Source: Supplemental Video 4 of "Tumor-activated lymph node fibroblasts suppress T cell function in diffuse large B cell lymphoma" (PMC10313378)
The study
The authors use patient samples and IμHABcl6 mice, which develop spontaneous DLBCL because Bcl6 is expressed in mature B cells, to examine fibroblastic reticular cells (FRCs), the fibroblasts that T cells normally migrate on in lymphoid organs, and how they interact with tumor-infiltrating lymphocytes (TILs).

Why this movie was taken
It is one of a pair of 2D motility assays with mouse cells. CD3+ TILs isolated from the spleen of IμHABcl6 mice were placed on a monolayer of FRCs from IμHABcl6 mice; the companion movie uses the same kind of TILs on FRCs from wild-type mice. It is a single greyscale panel that looks like transmitted light, with no fluorescent marker described. The total imaging time is 1 h; the frame interval is not given and no clock is visible in the frames seen. A white scale bar is drawn without a length. Red arrows were added by the authors; their meaning is not explained.

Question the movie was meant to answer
How do the TILs behave, in movement and shape, on a monolayer of FRCs from lymphoma mice?

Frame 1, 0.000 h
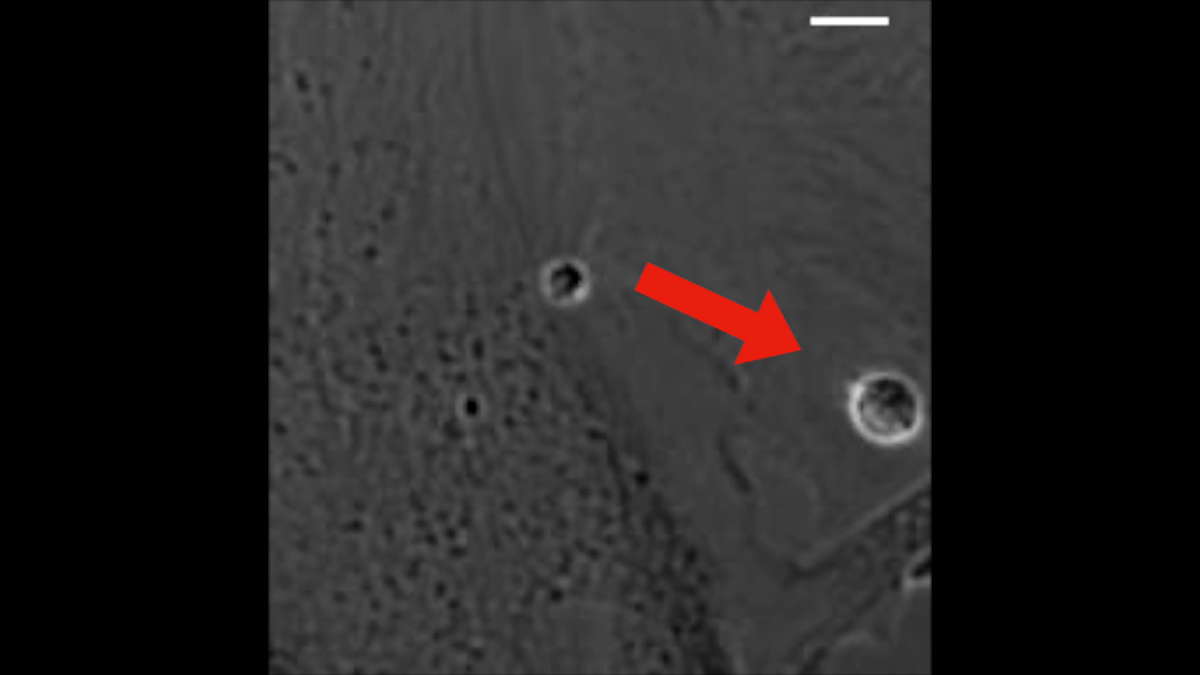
Two cell types share this dish: fibroblastic reticular cells (FRCs) from a lymphoma mouse form the floor, and splenic T cells from such mice (TILs) sit on it. In healthy lymphoid organs, FRCs build the network T cells crawl along, offering chemokines such as CCL19 and CCL21 and integrin ligands such as ICAM-1. A migrating T cell normally polarises, pushing out an actin-rich front and drawing in a myosin-rich rear, and its adhesions must turn over for it to advance. The assay asks whether TILs still do this on FRCs from diseased tissue, or whether they stall, adhere too firmly or change shape.

The FRCs are flat and very widely spread, with organelle- or vesicle-rich cytoplasm grading into thin, smooth sheets, and faint lines that are probably stress fibres or cell margins. Two compact cells, presumably TILs, rest on them. Both are round with bright halos, so they stand tall rather than flattening onto the FRCs. The larger, toward which the arrow points, has only a slight bump on its rim, possibly a small protrusion; neither shows a clear front and rear. That suggests they are unpolarised now, but one frame cannot tell a stationary cell from one pausing, newly settled or unhealthy.

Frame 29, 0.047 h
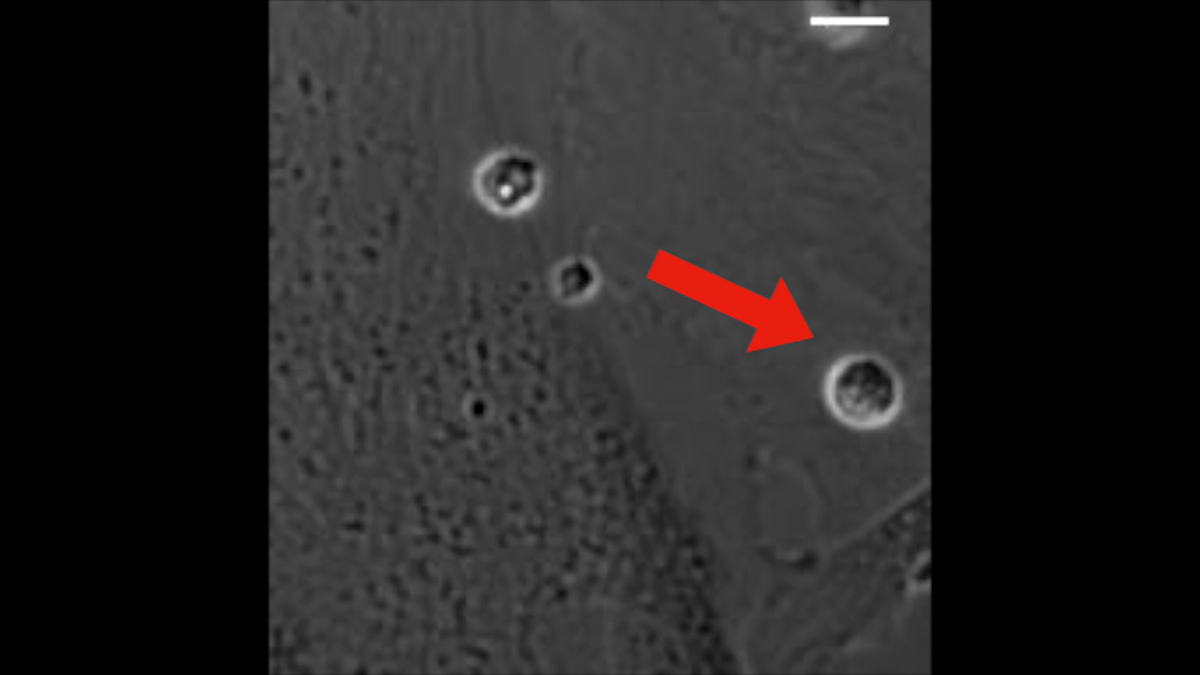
The arrowed TIL makes a brief attempt at protrusion but does not build a lasting leading edge. The bump on its rim gives way to an open, uneven edge on roughly the same side, which closes again within about two minutes, leaving a smooth round cell. This is probably cortical actin ruffling or blebbing that failed to stabilise, though tilting of a loosely held cell could look similar. Relative to the FRC below, the TIL shifts by somewhat under half its diameter toward the side of the bump, so it is not firmly locked in place, but this could be weak crawling or rolling.

A second large round cell appears abruptly beside the small one, shifts once, then stays put. It probably settled from the medium, so the TILs may still be landing and making first contacts. Another is just entering at the edge. The small cell moves only with the FRC beneath it, so it appears stationary, and its size leaves its identity and health uncertain.

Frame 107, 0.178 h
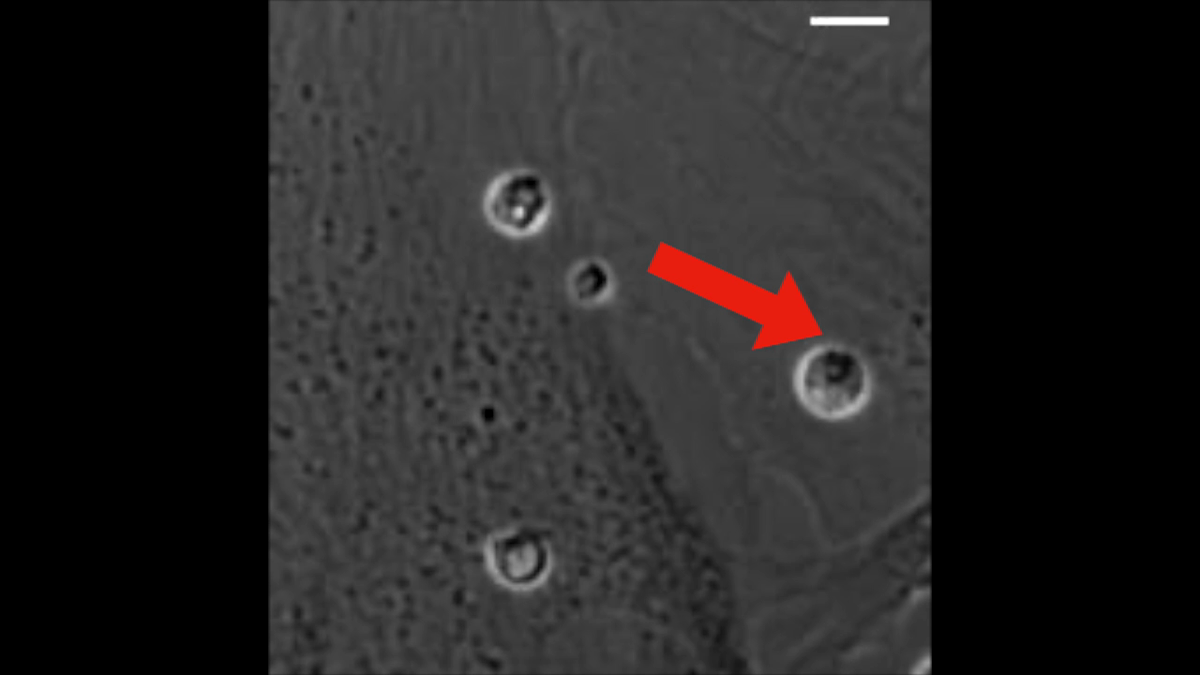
The arrowed TIL creeps rather than migrates. Over about eight minutes it moves about 0.4 of its diameter across the FRC, with no lasting front or rear. A little past halfway, its outline elongates slightly and one side of the rim opens; within a few minutes it is round again and its path bends. Protrusion therefore still starts, but is probably not stabilised by adhesion or sustained Rac-driven actin growth. For scale, T cells inside intact lymph nodes average more than 10 µm/min, roughly a cell diameter or more each minute [PMC4865483]. Rolling could still explain part of this shift.

The neighbouring large cell also stays round and slides about a third of its diameter toward the small one, which simply rides the slowly shifting FRC.

Other TILs are arriving from suspension. The one that was entering sweeps across the field at about three diameters per 30 s and leaves, slightly blurred, so the medium probably carries it above the FRCs. A later cell, apparently the same one in successive pictures, comes in along a similar line, slows from several diameters per 30 s to under one, and ends over the vesicle-rich FRC. That braking suggests a first adhesive contact, though settling out of the flow would also slow it, and it is too soon to say whether it will hold.

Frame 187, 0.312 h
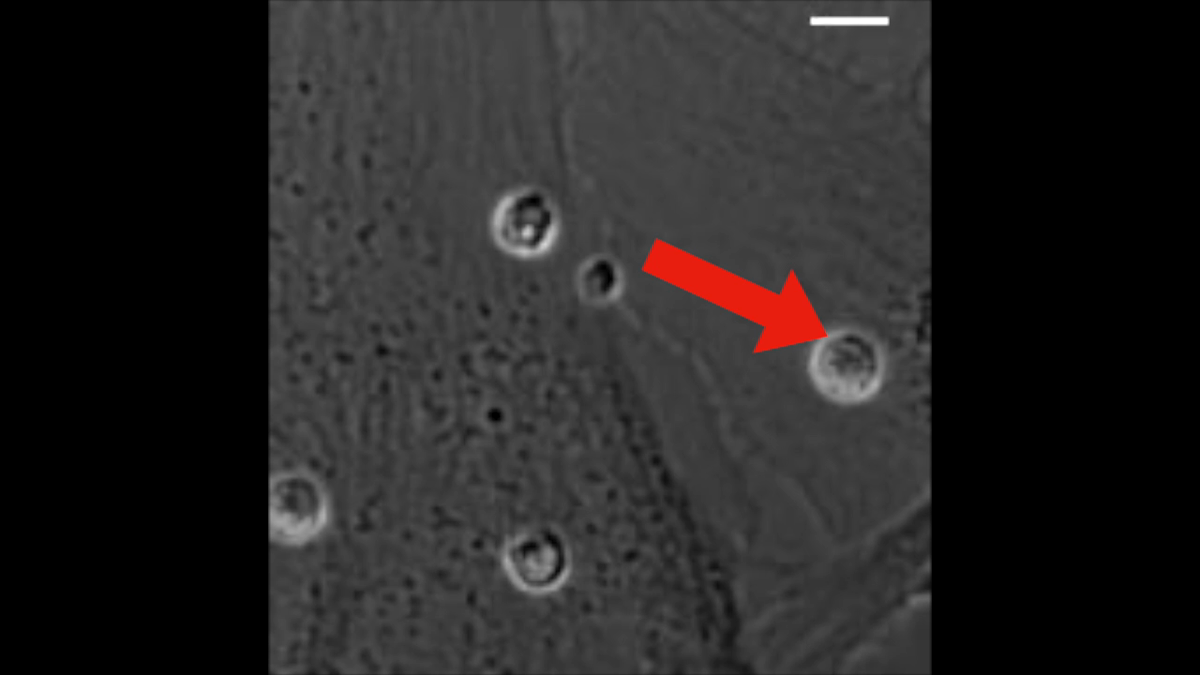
The arrowed TIL swings in place instead of migrating. Between views 30 s apart it shifts by up to a third of its diameter, repeatedly doubling back, so its path adds up to about two and a half diameters although it ends only a quarter of a diameter from its start. Its neighbours do not share these reversals, so it is not the dish moving. The cell is probably held by a small or weak contact on which it pivots or rolls, and its shifting internal texture fits that. Its rim again looks uneven briefly, but no front forms, so weak protrusive activity cannot be told from tilting.

The large cell near the small one slides steadily, still round, rather more than a quarter of its diameter toward it. The recently landed cell has stayed, so it has attached, and it drifts about a quarter of its diameter over the vesicle-rich FRC without spreading. The small cell still rides with the FRC.

Traffic overhead increases late in this interval. Several round cells and a doublet sweep through over successive pictures in the same general direction, which points to shared flow rather than crawling. The doublet passes right by the attached cell without stopping. One round cell following that stream slows sharply at the far edge as the interval ends, probably beginning to attach. Contact is therefore still captured only selectively.

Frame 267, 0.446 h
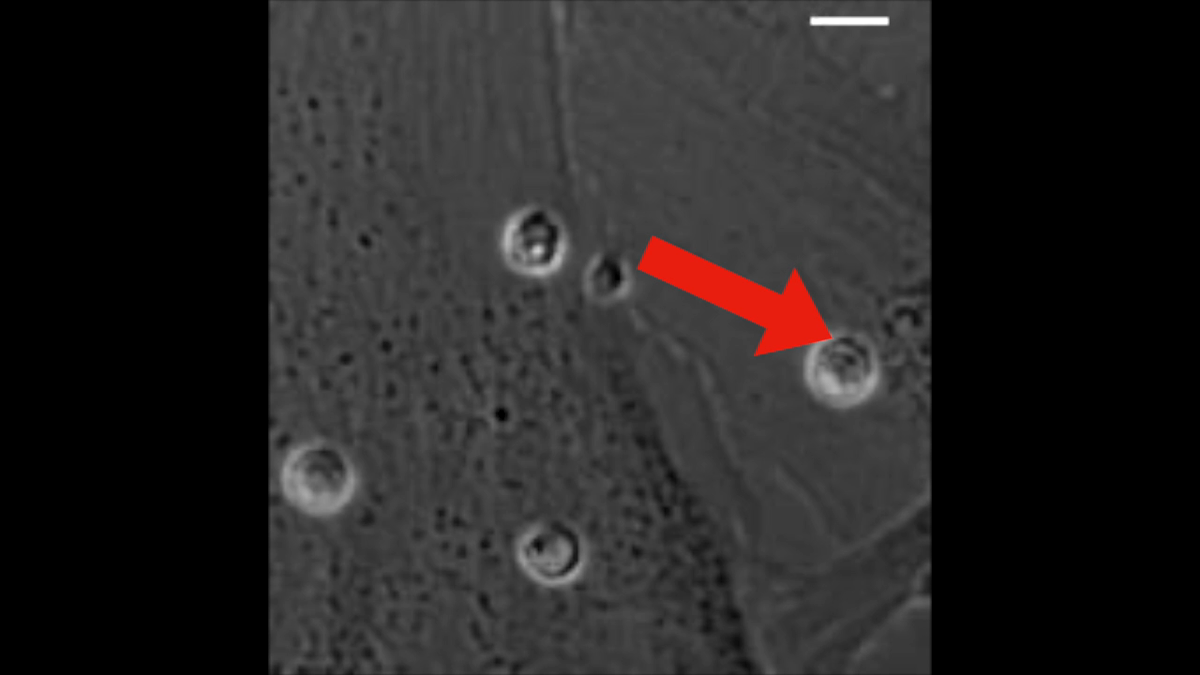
The TILs stay attached but still do not polarise. The arrowed cell jumps by more than 0.4 of its diameter across the FRC within about 30 seconds, then returns over several minutes, ending almost exactly at its start, and its swings become much smaller after the jump. Neighbouring cells do not share the jump, so dish drift is an unlikely cause. This supports a small, flexible contact on which the cell swings or rolls, although a brief, unstabilised push from its own cortex would look similar; the quieter behaviour afterwards could mean the contact is firming. Its rim stays round.

The cell at the far edge has now clearly settled. It covers over a third of its diameter across the FRC, fastest at first and then slowing, without flattening. The large cell near the small one slides another 0.3 of a diameter, keeping the same orientation of its internal features, so translation rather than rolling explains its motion. The attached cell over the vesicle-rich FRC shifts about a quarter of its diameter, roughly half of it shared with the FRC around it, and the small cell still rides with the FRC.

Other cells still pass without holding: one round cell crosses a corner of the field over about a minute and leaves, and a refractile body is seen once. A few stable contacts are evidently not enough to start amoeboid crawling.

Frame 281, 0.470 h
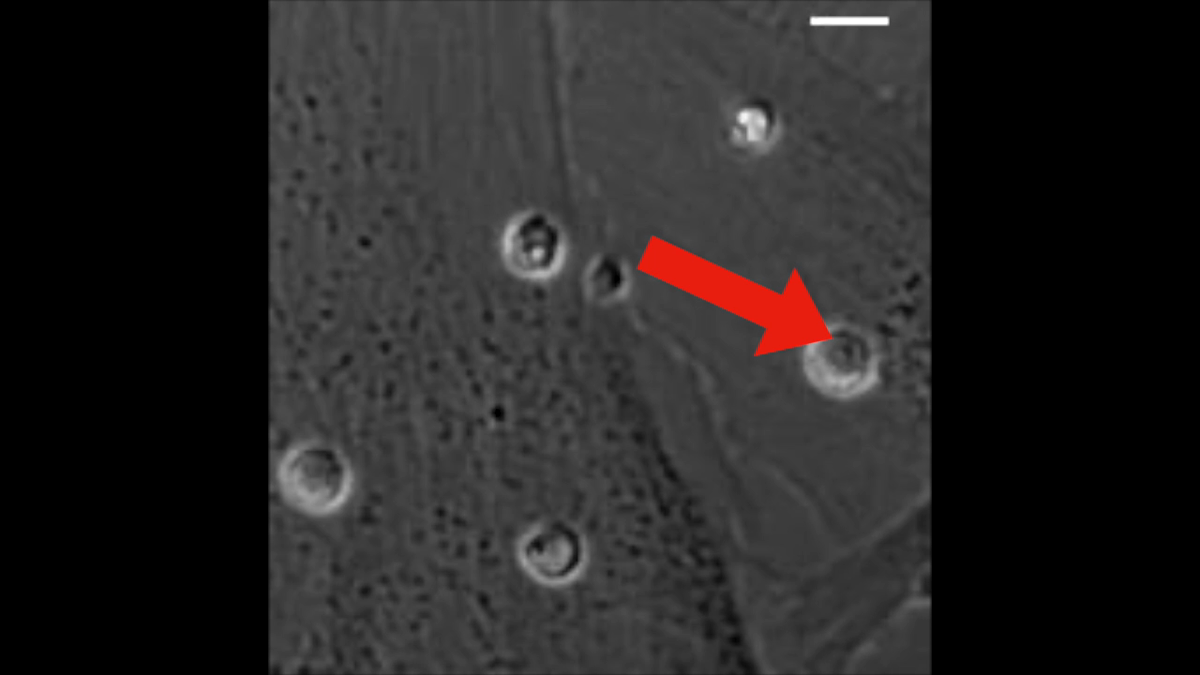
The arrowed TIL remains attached and unpolarised, with a small cortical disturbance at the end. Over about a minute and a half it shifts roughly a tenth of its diameter across the FRC, in small steps and without the large swings seen before. Its internal texture changes as it does so, which fits slight turning on a small contact. In the last view its smooth rim becomes irregular, with a small point or notch on the side facing the FRC's vesicle-rich cytoplasm. This could be another brief ruffle or bleb, but a single view cannot separate it from tilting.

The other attached TILs stay round and shift only a few percent of their diameter. Beneath them the FRC is active: vesicles beside the arrowed cell rearrange, probably by transport along its microtubules.

A smaller, highly refractile cell has just appeared over the smooth FRC sheet. It may be a TIL landing or drifting past, or a condensed, dying cell; whether it stays will help tell.

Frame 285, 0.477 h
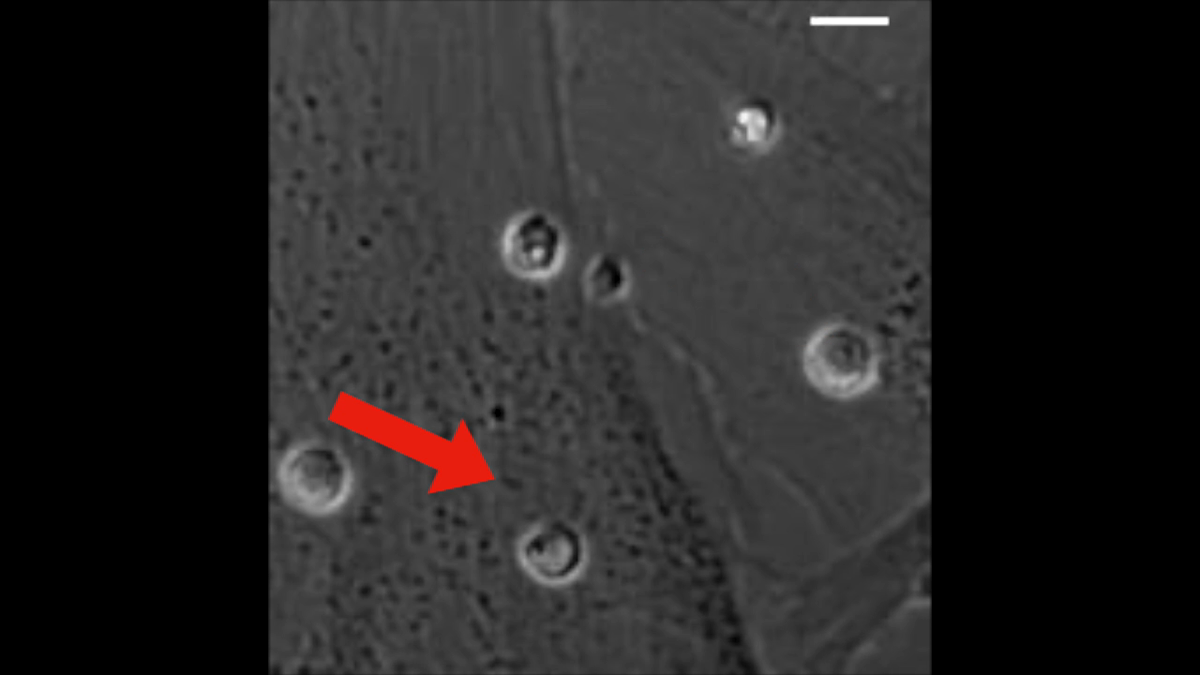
No biological time passes in this interval. The TILs, the refractile cell and even the FRC's vesicles hold identical positions and texture because the recording captures a new view only about every 30 seconds and the same view is still on screen; only the authors' arrow has moved. The stillness therefore says nothing about the cells: the refractile cell cannot yet be called attached, and the irregular rim of the previously arrowed TIL cannot be called a lasting protrusion.

This sampling also limits what the whole movie can show. A protrusion that forms and collapses within half a minute could be missed, and a cell carried by the medium can cross several of its own diameters between views.

The arrow now lies near the round TIL that landed on the vesicle-rich FRC, probably marking it as the next example. That cell is attached but unspread, with no clear front or rear; whether it can polarise and crawl awaits later frames.

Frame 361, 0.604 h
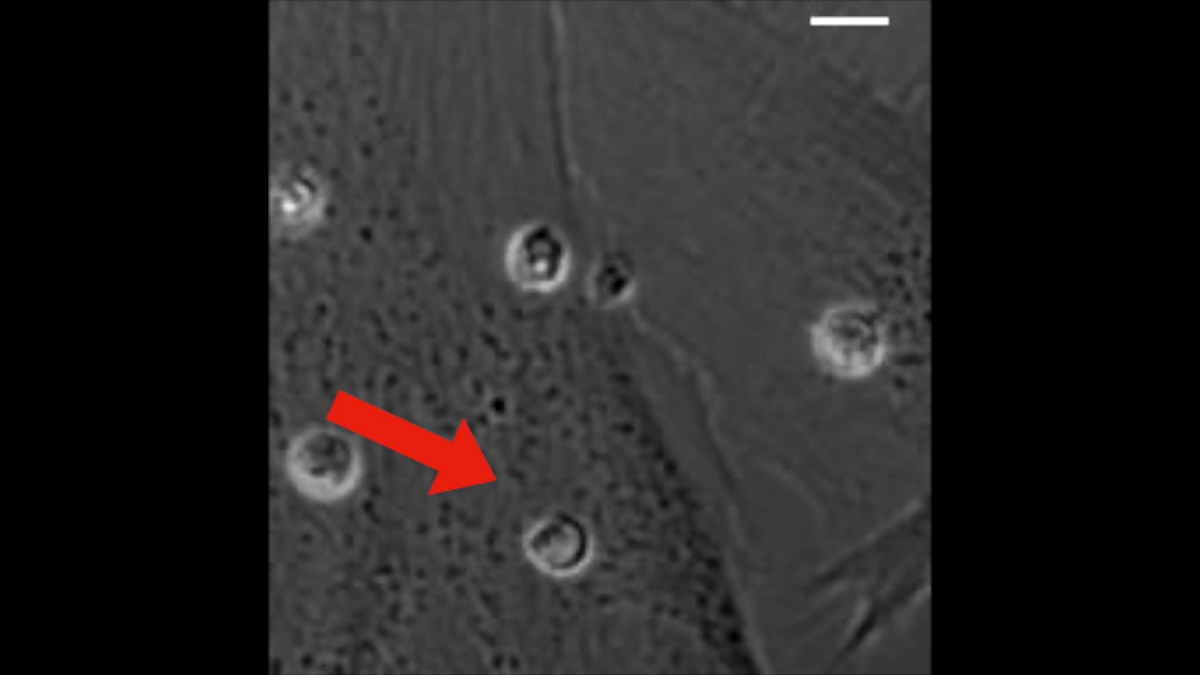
The newly arrowed TIL holds its contact and becomes lopsided, but does not crawl. Over nearly eight minutes it shifts only about 0.15 of its diameter, about as far as the FRC around it. Meanwhile one side of its body draws out into a blunt point, clear from about 0.51 h and still present at the end, with dark internal material extending into it. This lasts far longer than the first TIL's ruffles, so it is a sustained asymmetry. The cell does not move toward the point, so it is probably a stalled protrusion, or a rear or tether held by adhesion, rather than a working front.

The first arrowed TIL now drifts slowly one way, by somewhat over a quarter of its diameter and without its earlier large swings. Its rim becomes notched and frayed on more than one side and its interior looks coarser. This is probably unfocused cortical ruffling or blebbing, though declining health or slight defocus could contribute. The large cell still slides beside the small one, its internal features keeping their orientation.

A refractile cell like the one seen before lies about five diameters along after 30 s and is gone within about a minute more; probably the same cell, carried by the medium and never held. Other round cells also pass through. FRC vesicles keep rearranging, and an FRC margin away from the arrowed TIL develops dark streaks, probably from contraction or folding. The floor is alive and active while the TILs fail to crawl.

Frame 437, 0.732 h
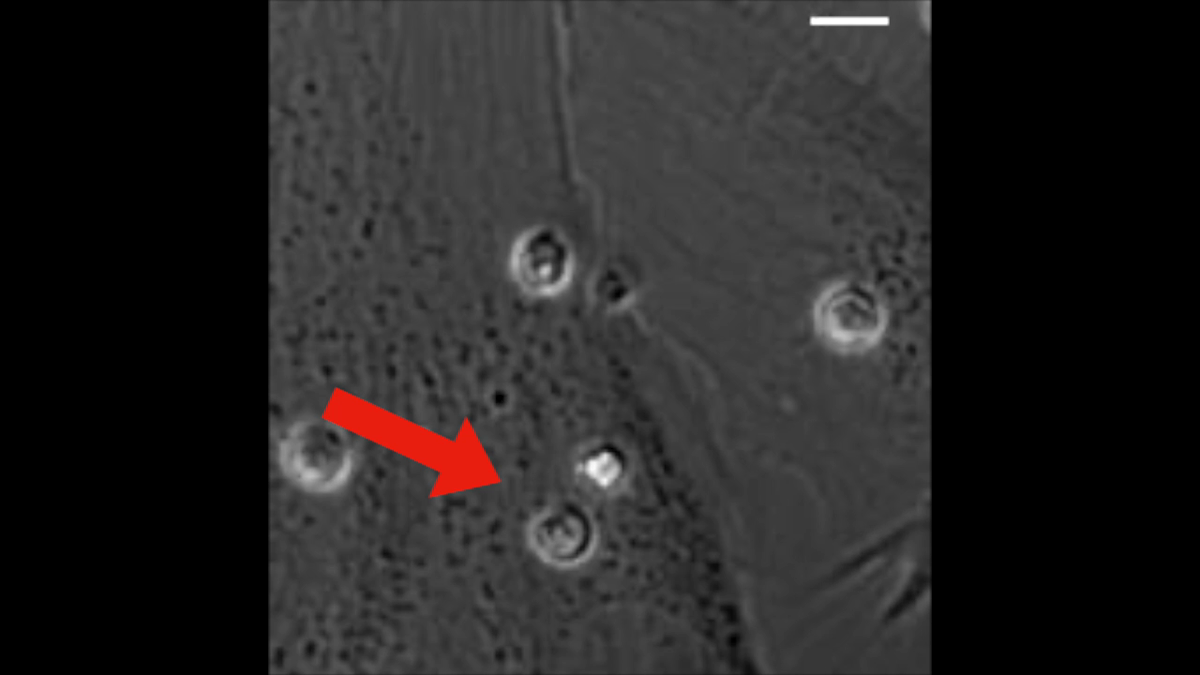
The arrowed TIL keeps its grip on the vesicle-rich FRC and loses the asymmetry it had built. The blunt point on one side persists for about the first two minutes, then withdraws, leaving a nearly round outline by about 0.65 h while the interior rearranges. A shape that lasts several minutes and then relaxes without displacement fits a protrusion or anchored rear that was never coupled to traction. Over nearly eight minutes the cell moves only about 0.15 of its diameter, and a nearby dark vesicle shifts by a similar amount, so the FRC probably carries it.

The first arrowed TIL continues its slow drift, by about 0.3 of a diameter, mostly in the first five minutes. Its frayed rim becomes smoother by the end, so the disturbance was reversible, weakening my suggestion of declining health. The large cell beside the small one has nearly stopped sliding.

Round cells at the edge come and go, and one passes out of focus, probably suspended above the FRCs. A small refractile cell lies by the first TIL and, 30 seconds later, one like it lies beside the arrowed TIL. If it is the same cell, it is being carried by the medium, so its closeness to either TIL need not mean a stable contact. The FRC margin with dark streaks keeps changing shape, so the floor remains mechanically active.

